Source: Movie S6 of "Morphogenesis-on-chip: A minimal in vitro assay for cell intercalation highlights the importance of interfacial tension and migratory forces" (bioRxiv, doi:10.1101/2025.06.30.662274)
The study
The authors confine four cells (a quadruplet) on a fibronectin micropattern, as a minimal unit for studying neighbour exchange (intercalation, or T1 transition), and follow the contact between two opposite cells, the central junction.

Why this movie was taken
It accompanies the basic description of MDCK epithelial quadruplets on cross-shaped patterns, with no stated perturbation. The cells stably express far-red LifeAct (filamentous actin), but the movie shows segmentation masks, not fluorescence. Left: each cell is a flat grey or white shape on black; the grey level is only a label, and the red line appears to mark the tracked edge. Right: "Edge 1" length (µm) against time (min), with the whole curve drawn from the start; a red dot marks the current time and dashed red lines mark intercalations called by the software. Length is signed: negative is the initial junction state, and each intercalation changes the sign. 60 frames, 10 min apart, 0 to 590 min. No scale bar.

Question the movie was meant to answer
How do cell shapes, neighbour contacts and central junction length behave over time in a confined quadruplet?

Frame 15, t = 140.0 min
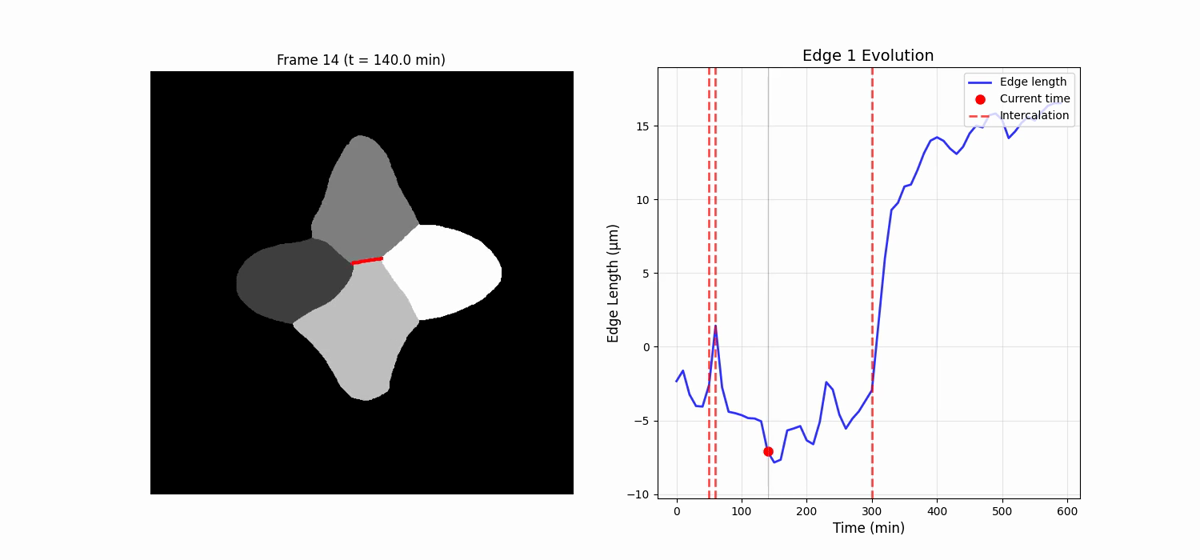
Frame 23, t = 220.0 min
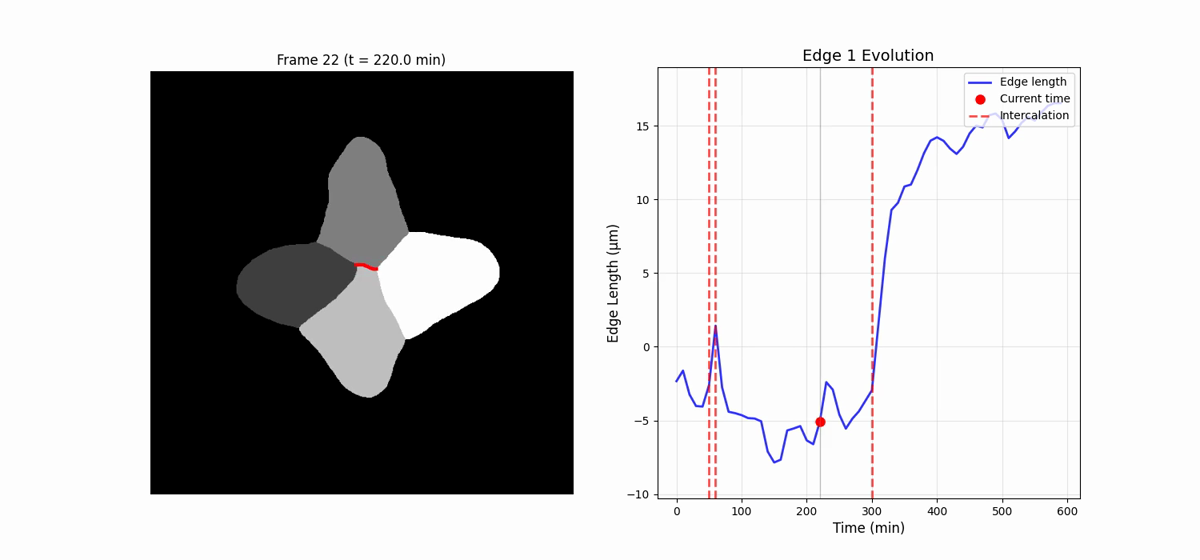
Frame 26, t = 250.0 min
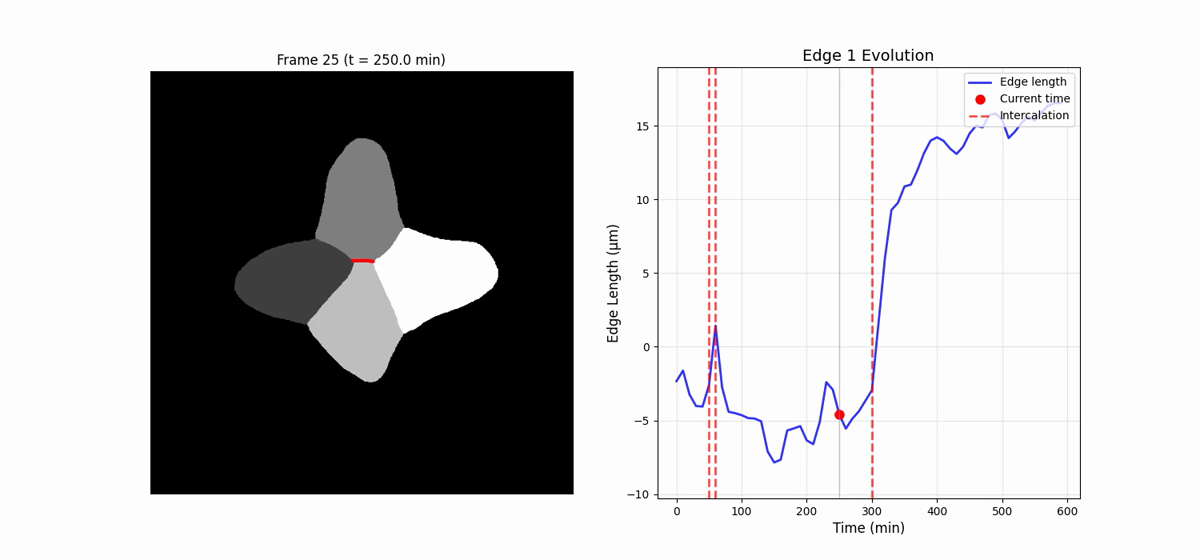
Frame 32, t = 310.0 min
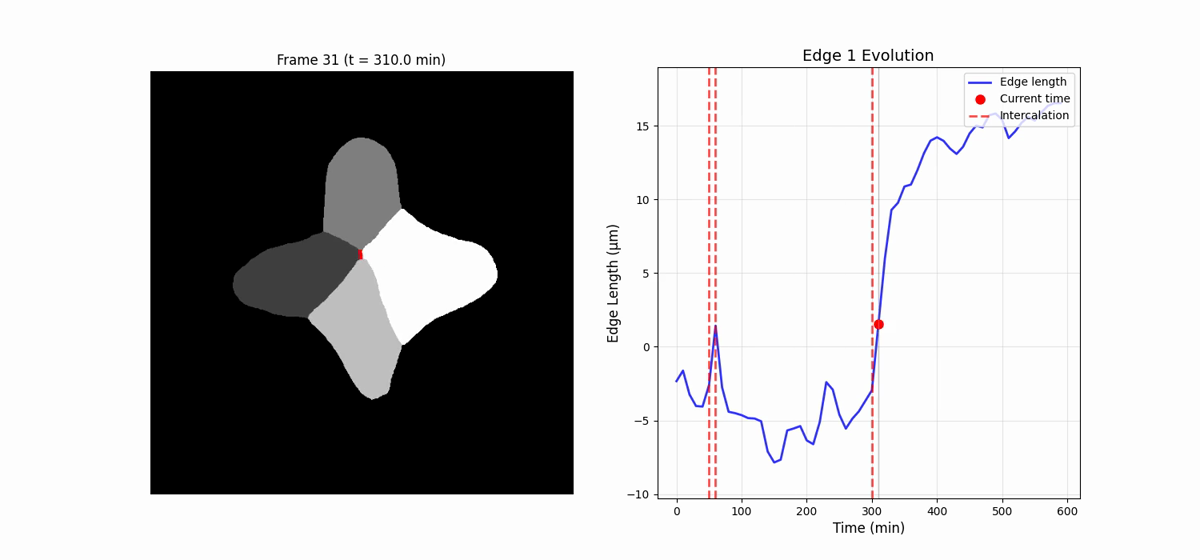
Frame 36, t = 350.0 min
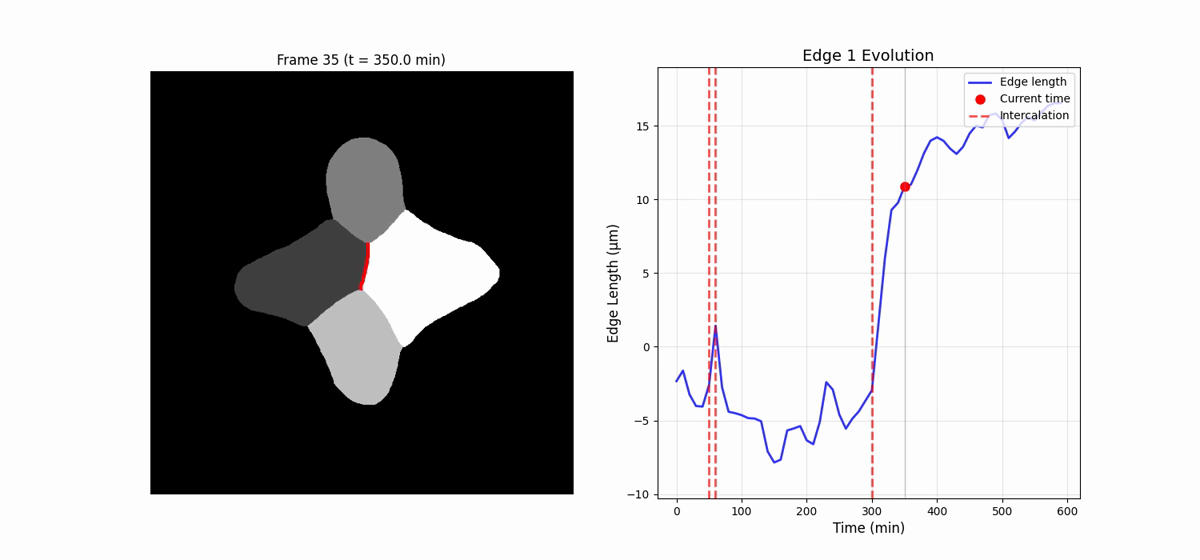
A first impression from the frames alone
The lower cell moves in inchworm fashion, inward and then outward, with its outer tip leading its inner end both times; the lasting exchange falls in the outward step. Seen (distances estimated by scaling the masks to the plotted junction length): the outer tip withdraws about 4-5 µm from 220 to 280 min, mostly by 250 min. The inner end, with the central junction, then shifts about 3-4 µm toward the upper cell, mostly from 250 to 280 min. After 280 min the sequence reverses: the outer tip re-extends by about 7 µm to 320 min, with roughly 3 µm of that in the 300-310 min interval that contains the crossing. The inner end retreats about 10 µm from 300 to 350 min, continuing after the tip stops. The tip appears to lead the inner end by roughly 20-30 min each time. The notes treat withdrawal, re-extension and retreat separately. Inference: the swap may be one cell's crawl step (protrude, detach the rear, retract), with the old junction acting as its trailing adhesion. Alternatively, the contracting upper cell first drags the lower cell inward and the lower cell then pulls back.

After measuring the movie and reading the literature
Cell tip slips and regrips around neighbour swap
In one four-cell island, the lower cell's outer tip slid in from its adhesive arm and later re-extended, its inner end following by roughly one or two frames each time, and the lasting neighbour swap happened while the tip was re-extending; this was one event, and its cause was not tested.

Limits first. This is one episode in 1 of 4 cells of one quadruplet. Repetition could not be tested, and no supplied movie tests cause.

The movement is real. I registered the masks to S5, the LifeAct and transmitted-light movie of the same quadruplet. The lower cell's tip withdrew 5.3 µm between 220 and 290 min and re-extended 7.3 µm by 320, with 3.3 µm of that in the 300-310 min swap interval. Its inner end moved about 5 µm in, then 10.6 µm out, far above the 0.24-0.50 µm quiet variation. The body edge visibly leaves the arm, leaving fibres and faint stationary actin patches, and returns over them. A low LifeAct threshold sees those patches and hardly registers the withdrawal, so thin material stays behind.

The order holds but the lag is shorter than claimed. Mask half-times give tip leads of 20 and 13 min; the LifeAct edge gives about 10-13 and 7-9 min, at or below the frame interval in the outward step. The coupling exceeds all 44 circular shifts (0.69 against at most 0.20), but only this episode carries it: outside it the correlation is -0.36.

The crawl-step reading is only partly supported. The inward half is withdrawal with loss of spread area (555 to 449 µm², unrecovered at 370 min), not protrusion at the inner end. Meanwhile the upper cell contracts and its inner edge keeps moving away after the swap. I infer, untested, that the shared junction drifts inward because the upper cell contracts against a lower cell with a weakened outer hold, and that regaining the arm helps the exchange. Several findings count against a necessary role for the tip: the junction was shortening from 260 min, before re-extension; the right cell was already expanding; and the transient swap at 60 min had no comparable tip excursion.

Other movies add little. In S7 one contacting cell's tip drifts out about 1.4 µm around the swap, without a matching withdrawal; labels make its inner ends unusable. In S8, which has no swap, 0 of 4 cells show the lag.

The source paper shows the withdrawn and re-extended tip in Fig. 1C without comment. Fig. 3 gives the wider rule on retraction and outward migration. Fig. 2 is another quadruplet. What I did not find there, or in the searches, is the within-cell order. It is a detail of a known mechanism and a lead for faster imaging of more swaps.

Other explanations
1. One cell's crawl step with the old junction as trailing adhesion (about 15%). For: tip then inner end in both directions; interior features shift with the body (1-2 µm by LifeAct, 3-5 µm by transmitted light, low match scores). Against: the inward half is tip withdrawal with area loss, not protrusion at the inner end.
2. The upper cell drags the lower cell in (about 10%). For: it contracts throughout and shares the moving boundary. Against: the tip moves before the inner end.
3. Side-cell expansion drives the swap, tip motion incidental (about 20%). For: the right cell expands before and across the swap, and the 60 min swap occurred without a tip excursion. Against: the left cell expands mainly after the crossing. Not separable here.
4. Segmentation error (about 5%): excluded for the existence of tip motion (S5), not for the exact lag, because the upper/lower junction is faint in LifeAct at 230-300 min and I have no mask-independent inner-end position.

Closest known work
Nearest opened: the source preprint (10.1101/2025.06.30.662274). Same: this event in Fig. 1C, and outward migration of contacting cells shrinking the junction (Fig. 3). Left as new: only the order within one cell (tip, then inner end) in one event, and the return over faint remnants. PMC8265563 (excerpts opened): review in which crawling and junction contraction are two motors of cell rearrangement; no single-cell tip timing in the passages read. From search openings only, not opened: PMC7614879 (retraction fibres as memory of interphase shape in mitotic rounding and respreading; no exchange), PMC10866519 (simulated crawling plus differential adhesion in convergent extension), PMC5703647 (exchange driven by stochastic junction fluctuations).

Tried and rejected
Mask artefact for the tip: rejected with S5. Whole-field drift: upper tip stays within about 0.5 µm while the lower tip moves. General tip-inner coupling: not seen in the other 3 cells of S6 or the 4 of S8, with a measure that recovers the S6 lower cell (r = 0.61 at 10 min). S7 lag: a check ignored image rotation and used an assumed scale; the aligned, de-duplicated repeat still has jumping inner ends, so S7's correlations are set aside; its lower contacting cell peaked at zero lag (0.42), not a tip lead. My first report called S7 a weak negative; it is untestable for lag. Phase correlation of the remnant patches failed (dominated by the body edge); block tracking is only indicative.

